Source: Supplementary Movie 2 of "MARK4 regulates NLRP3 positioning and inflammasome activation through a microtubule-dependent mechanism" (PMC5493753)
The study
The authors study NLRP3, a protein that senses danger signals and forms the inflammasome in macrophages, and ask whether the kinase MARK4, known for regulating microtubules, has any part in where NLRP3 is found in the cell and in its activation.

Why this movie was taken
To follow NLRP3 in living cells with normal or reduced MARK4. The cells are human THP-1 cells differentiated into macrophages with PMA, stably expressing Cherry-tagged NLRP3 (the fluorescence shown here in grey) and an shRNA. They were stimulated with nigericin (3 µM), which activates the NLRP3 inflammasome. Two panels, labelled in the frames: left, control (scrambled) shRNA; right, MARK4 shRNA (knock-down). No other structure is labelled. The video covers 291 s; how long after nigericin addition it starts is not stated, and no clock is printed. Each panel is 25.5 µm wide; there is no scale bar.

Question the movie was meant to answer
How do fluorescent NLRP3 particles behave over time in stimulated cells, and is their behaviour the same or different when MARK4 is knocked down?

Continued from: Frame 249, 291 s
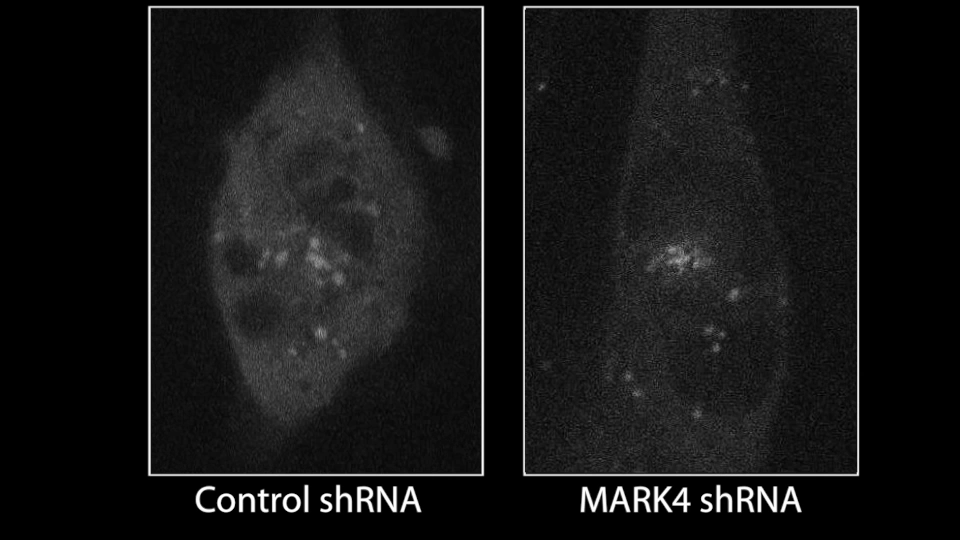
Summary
NLRP3 senses nigericin-induced stress. In other work on THP-1 cells, NLRP3-bearing vesicles collapse at the microtubule-organising centre by about 25 min after nigericin (PMC13226650). Here both macrophages already hold NLRP3 as a diffuse pool plus discrete particles at 0 s, and they keep that division to 291 s. Most central particles hold position, probably tethered or crowded, while outer ones alternate long pauses with short moves and occasional runs.

In the control cell, the central group persists while margin particles thin and reappear. One margin particle slides about 2.7 µm at 138–144 s and another probably about 5 µm by 281 s. One particle joins the row at about 219 s. The brightest approaches by 228 s, then retreats by 270 s.

In the knock-down cell, the perinuclear cluster loosens (129–162 s), re-forms as a row by 194 s and tightens by 291 s. Outer particles make directed moves at 57–65, 173–181 and 220–240 s, at about 0.25–0.5 µm/s, probably motor-driven on microtubules. The last leaves the cluster's flank, and another particle goes the opposite way. Neither cell forms one dominant speck.

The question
The movie answers this partly. It shows that NLRP3 particles move locally, with holds, runs and reversals, and that MARK4 knock-down abolishes neither clustering (0, 100, 194 and 291 s) nor apparent transport (65, 181 and 240 s). Runs of several micrometres, at similar pace, probably occur in both cells.

It does not settle whether behaviour differs. The knock-down cell has more scattered outer particles and the longest run that could be followed, yet also the tighter cluster. The control keeps a looser central group without sustained convergence. Dimmer haze, focus changes, uncertain particle identity and one cell per condition could produce these differences, and incomplete knock-down could leave active MARK4. Under five minutes, starting at an unstated time after nigericin, is also too short to show whether either cell later forms a speck.

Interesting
First, one spot over the knock-down nucleus stays within about half a micrometre of the same place from 58 s to about 230 s, and a spot is there again at 291 s, while its neighbours come and go. It could be tethered to the nuclear envelope or an organelle lying over it. Confidence in the persistence is fairly high, but low for the anchor. Z-stacks with lamin, γ-tubulin and organelle markers would test it.

Second, the knock-down cluster loosens and reassembles without sustained compaction, and at 220 s a particle sets off from its flank, so it may be particles exchanging on a stable scaffold, such as Golgi membrane or the microtubule-organising centre. Other work finds that nigericin-induced NLRP3 puncta form on dispersed trans-Golgi membrane (PMC9402428). Confidence is moderate, because focus contributes. Photoactivating NLRP3 in the cluster, with both structures labelled, would show whether particles leave and return.

Third, the control cell's cytosolic haze dims only gradually, by about a quarter. The knock-down cell's haze dims by a similar fraction, as bleaching would do, with no abrupt loss, suggesting that neither membrane has ruptured. Confidence is moderate for the membrane; whether the inflammasome is active is unknown. Timed nigericin addition with a membrane-impermeant dye and an ASC reporter would order these steps.

